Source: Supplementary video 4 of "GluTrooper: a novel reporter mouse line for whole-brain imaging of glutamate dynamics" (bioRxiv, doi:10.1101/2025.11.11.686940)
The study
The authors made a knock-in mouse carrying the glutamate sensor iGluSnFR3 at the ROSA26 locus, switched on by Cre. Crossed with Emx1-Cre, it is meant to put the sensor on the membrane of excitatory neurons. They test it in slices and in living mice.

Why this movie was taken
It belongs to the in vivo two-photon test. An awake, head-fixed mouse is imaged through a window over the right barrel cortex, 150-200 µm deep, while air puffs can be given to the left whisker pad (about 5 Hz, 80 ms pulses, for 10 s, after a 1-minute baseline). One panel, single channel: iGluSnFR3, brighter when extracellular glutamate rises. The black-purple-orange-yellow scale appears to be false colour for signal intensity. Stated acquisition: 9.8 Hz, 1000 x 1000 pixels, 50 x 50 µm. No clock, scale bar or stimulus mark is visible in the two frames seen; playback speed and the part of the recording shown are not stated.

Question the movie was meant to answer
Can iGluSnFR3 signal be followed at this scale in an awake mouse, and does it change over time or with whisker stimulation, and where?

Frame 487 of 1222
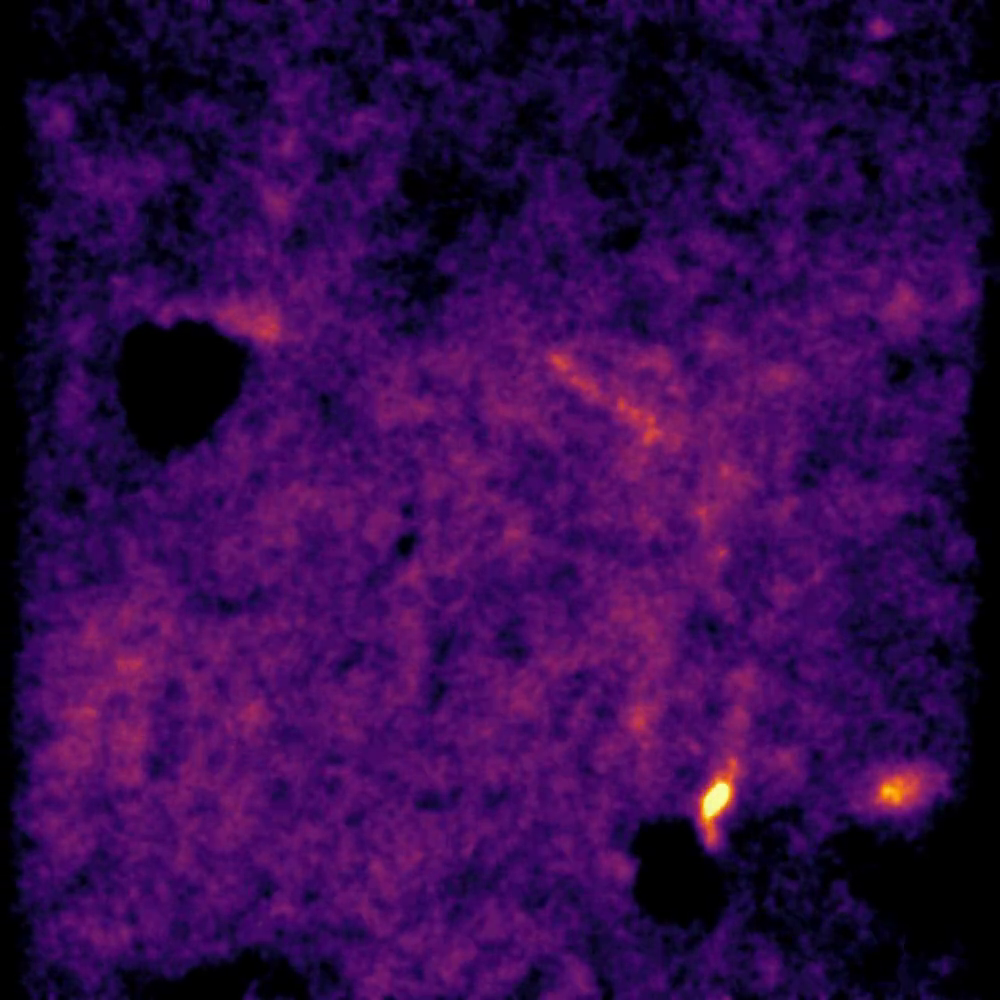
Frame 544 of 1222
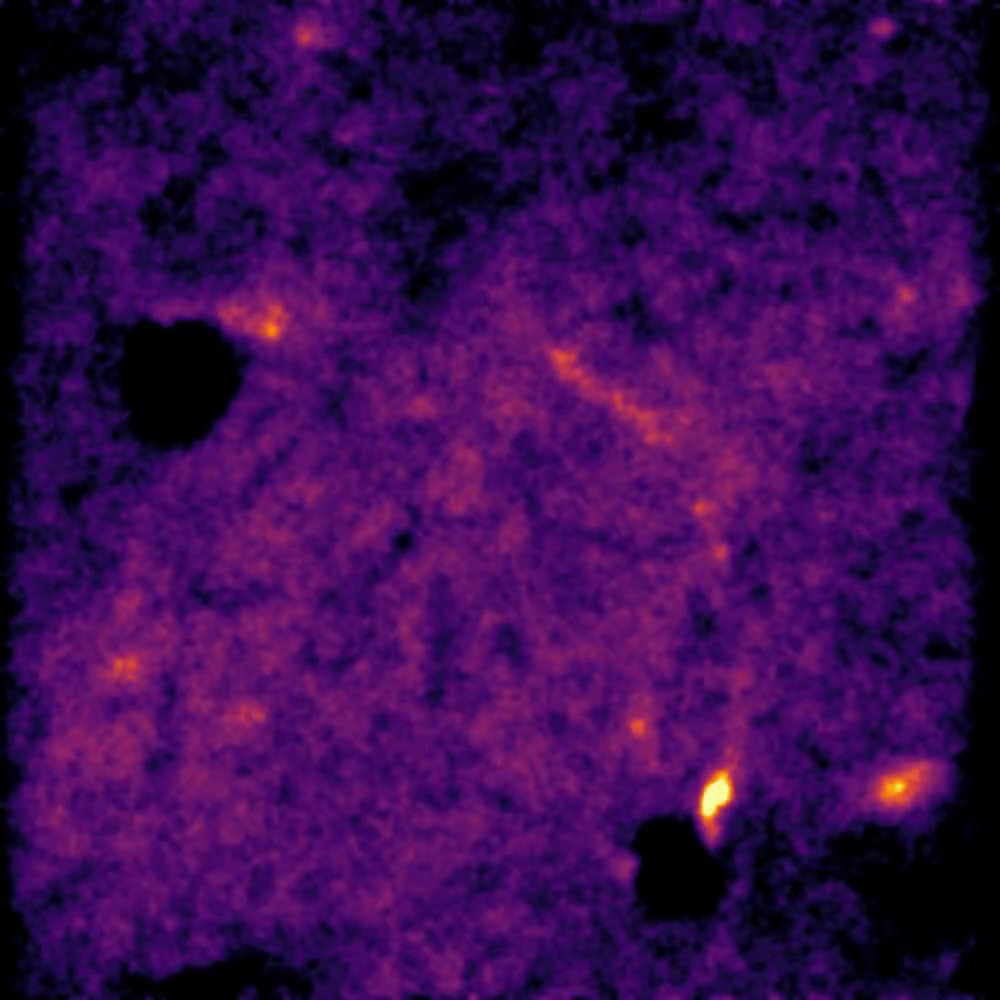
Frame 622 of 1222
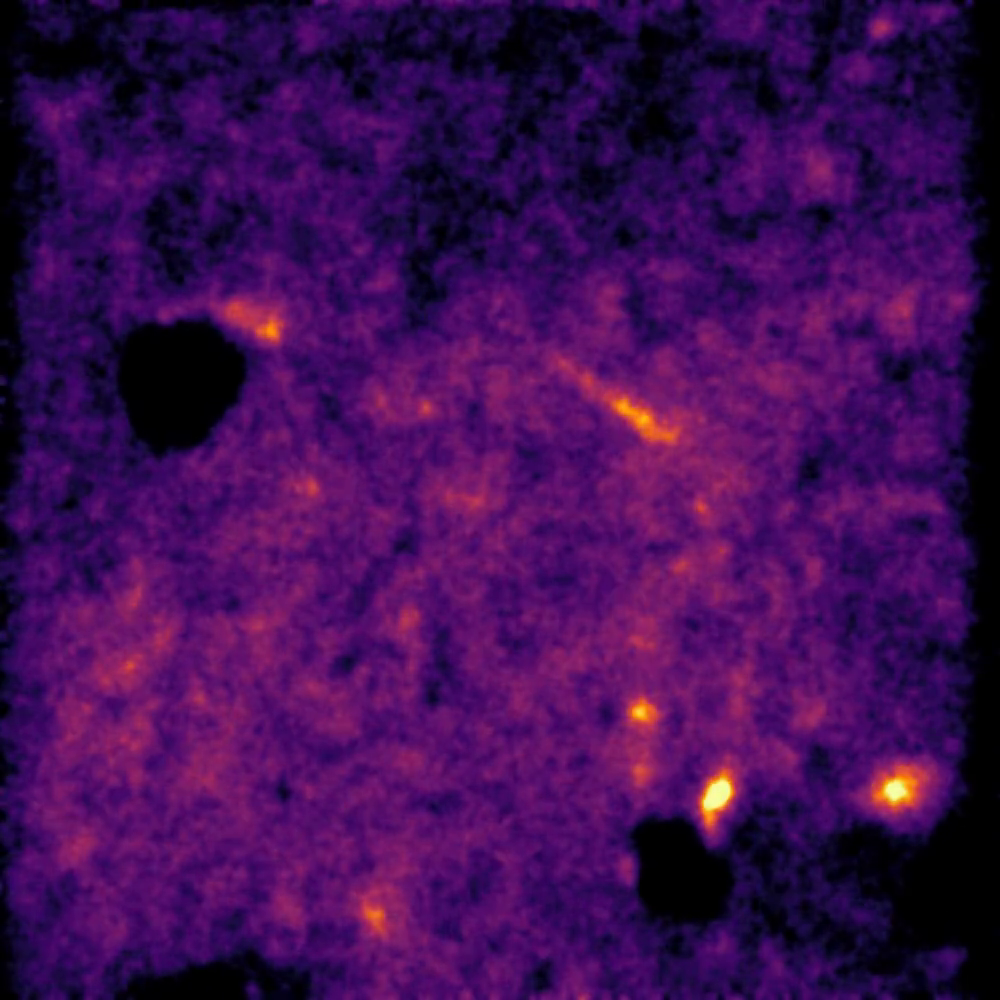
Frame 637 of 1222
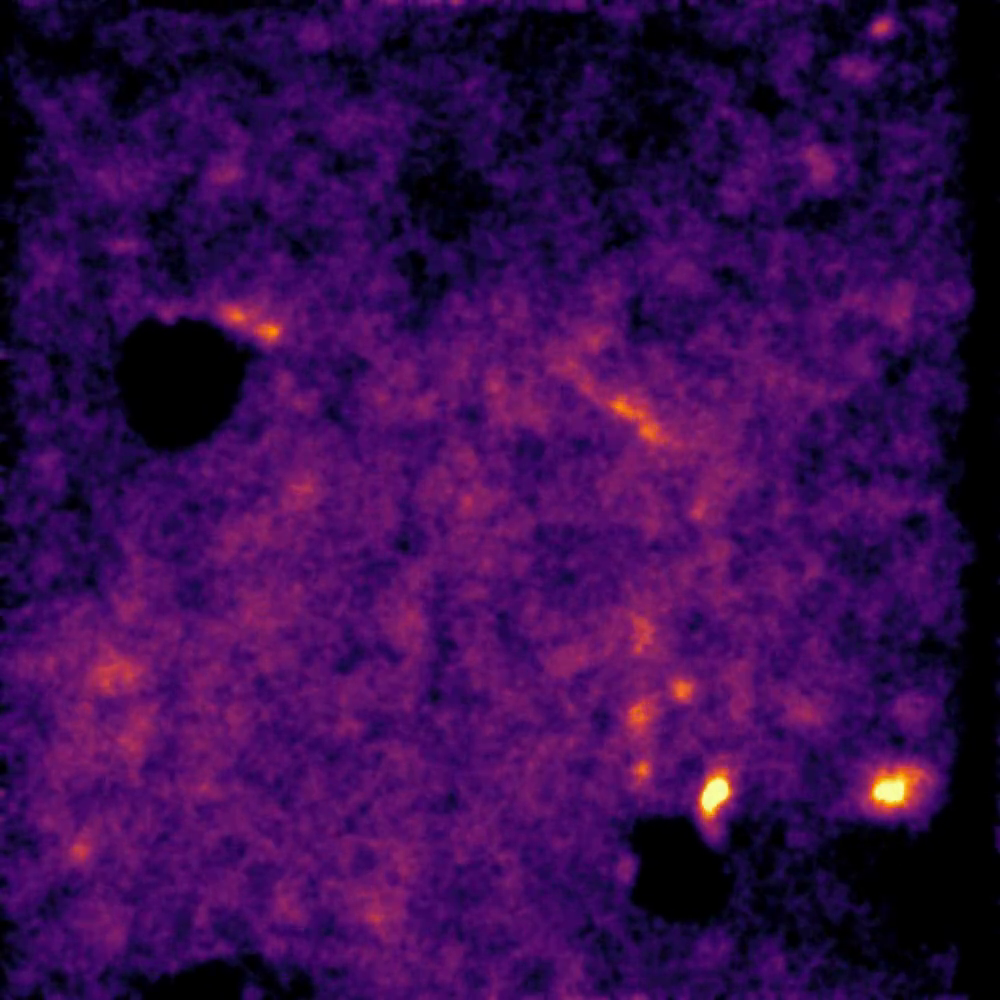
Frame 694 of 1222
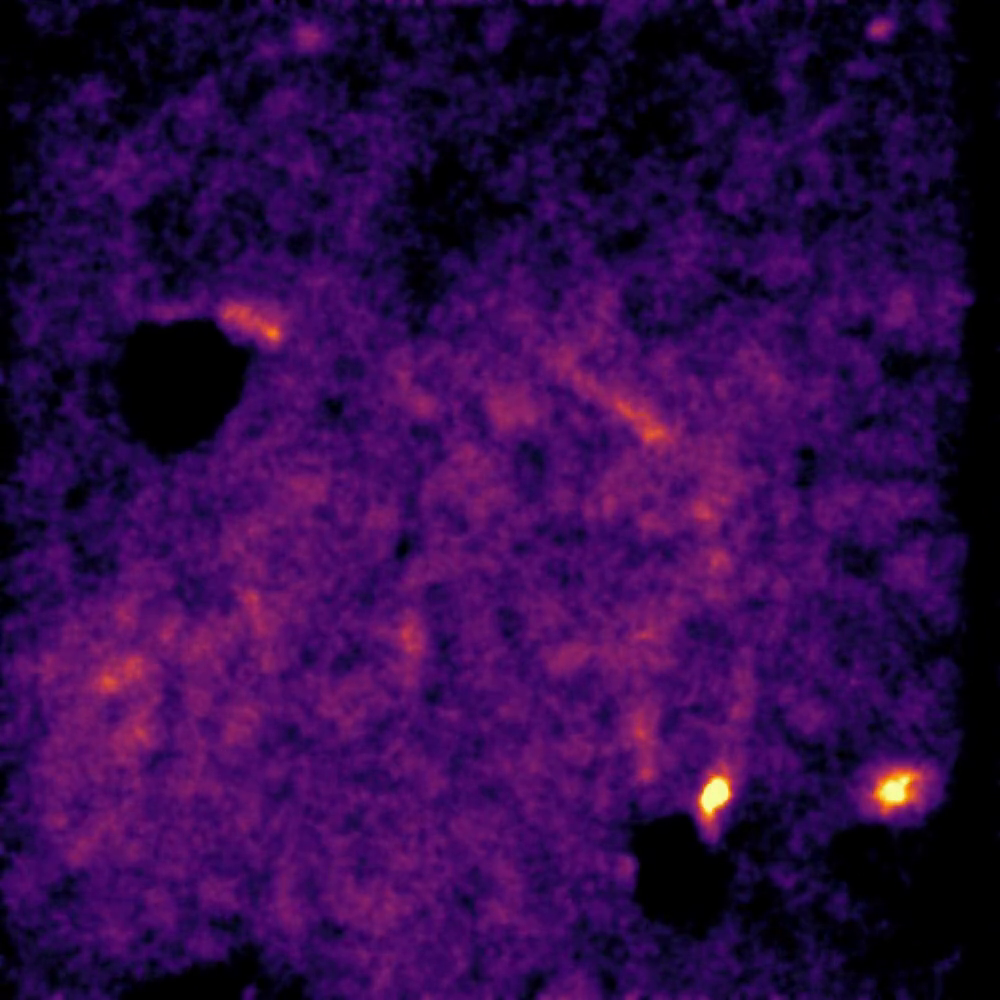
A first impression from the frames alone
A row of sites lights as a group during the expected puffs, whereas at other times mainly the middle site flares. Seen: in frames 622, 628, 637 and 663 two or three spots stand in a line above the lower void. In most other sampled frames with activity there (10, 105, 244, 349, 454, 768, 817, 908, 1047, 1114) the middle site dominates. Established: boutons on one cortical axon are often spaced a few micrometres apart, release is probabilistic, and repeated spikes can change release probability. Inference: one axon or spiny dendrite may have a reliable site that releases spontaneously and less reliable sites recruited only by sustained drive. If so, the sensor would be reading release differences along one process in an awake mouse. The rival is the roughly 1 µm lateral slip at the same time, which could bring more of an oblique process into focus.

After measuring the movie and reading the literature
Extra glutamate spots light once during whisker puffs
Once, around the time a mouse's whiskers were puffed, two normally dark spots either side of an often-flashing spot lit for about nine seconds, but about 20 spots across the view did likewise while the tissue was shifting, so the row cannot be read as one nerve fibre recruiting its weaker synapses.

What cannot be tested comes first: with one puff epoch, no depth record and no structural label, neither the cause nor a shared fibre can be established.

The row itself is real. A spot above the lower dark void flashes throughout the recording. About 4 µm above and 3 µm below it are two places that brighten together once, at frames 618-622, fading by about 715-720. At 19 of 19 detected flashes of the middle spot outside the window they stayed near background; at 2 of 2 inside they were bright.

Matching one plotted ROI of Fig. 3C to the movie by eye puts the stimulus near frames 577-678 (inference), so the flanks start about 4 s into it, close to the paper's mean peak near 3.5 s.

The column is not special. 22 sites across the field are brightest only in this window, against 0-9 in 16 of 18 other windows. Nothing links its members: no process is visible, and outside the window the flanks correlate with the middle no better than random positions (0.08, 0.09; null 5-95% -0.20 to 0.25). A comparable line arises in about 9% of random fields (rough model).

Nor is it cleanly glutamate. In the same seconds the correction margin steps by about 0.65 µm, the lower void enlarges, and static texture and void outlines change more abruptly than at any time after frame 150. The two earliest windows, in a different focal plane and without puffs, also show 12 and 18 unique sites. Of the 22 sites, 9 rise with or after the shift and 5 have not mostly faded by 720-740. Small synaptic structures are known to brighten or fade as the awake brain moves in depth (PMC7318612); the passages read describe no depth control.

On the other side, the flanks rise 10-15 frames before the lateral and void steps, are gone while the lateral offset persists, and brightening outnumbers darkening 29 to 3. I put glutamate as main cause at about 50% and a depth excursion at about 40%. A running mean of about 2 s hides single release events.

The paper already plots the field-wide rise and uses the middle spot as example ROI 3. That synapses differ in reliability is established (PMC11063817). Verdict: observation confirmed in one epoch of one field; single-fibre reading undetermined and unlikely (about 6%). Repeated trials with a structural channel and z-stack would settle it.

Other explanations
1. Axial/focal excursion brings other bright structures into the plane, about 40%. For: everything listed as against above, plus growth of the lower void from about 20.3 to 23.5-24.5 µm2 and a return dip in quiet texture near 741 (z -3.2). Against: flanks lead the measured lateral and void steps; 29 bright vs 3 dark; the void growth persists while the flanks fade.
2. One axon or dendrite with a reliable site and weaker sites recruited by drive, about 7% (a subset of the glutamate account). For: sites align within about 0.2 µm in x; flanks silent at 19 of 19 outside middle peaks. Against: no process visible between them; outside-window correlation with the middle is 0.08 and 0.09, indistinguishable from 249 random positions (mean 0.02, 5-95% -0.20 to 0.25); upper-lower r -0.13; a flanked line arises somewhere in about 9% of random fields (rough post-hoc model); one epoch. Low-release synapses would also give low correlation, so this is not a refutation.
3. Registration, noise or display artefact, under 5%: z > 7; residual local shift by the column at most 0.03 µm and no seam at its x position.

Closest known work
Nearest opened: PMC10250197 (passages). iGluSnFR3 in mouse V1 and barrel cortex resolves bouton and spine signals, including touch-evoked input. Same: sensor, cortex, whisker drive, single sites. Differs: identified structures and fast timing. Left as new here: only that two particular sites flanking an active one lit in one puff epoch.
PMC11063817 (passages): cultured hippocampal boutons vary in spontaneous and evoked release, positively correlated. Same: reliable vs unreliable sites. Differs: culture, isolated axons.
PMC9576736 (passages): release probability at single Schaffer boutons, slice culture.
PMC7318612 (passages): z-motion of a few µm in awake mice brightens or dims sub-micron boutons. Same: the confound here. Differs: corrected with a vessel reference volume.
PMC3457933 (abstract only): release varies among synapses of one axon.

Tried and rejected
A quiet-texture 'excursion score' and the edge/quiet projection timings were circular, with templates from the tested frames; not used. Fixed-lag correlations replaced them. The null for flank-middle correlation failed first (NaN) and was rerun: the flanks are no different from random positions. Lateral slip alone rejected for the flanks. Global residual shift after correction is at most about 0.07 µm, so the margin change of about 1.1 to 1.75 µm reflects correction already applied, not residual slip. The 22-site count is not unique to puffs: an early window gives 18.

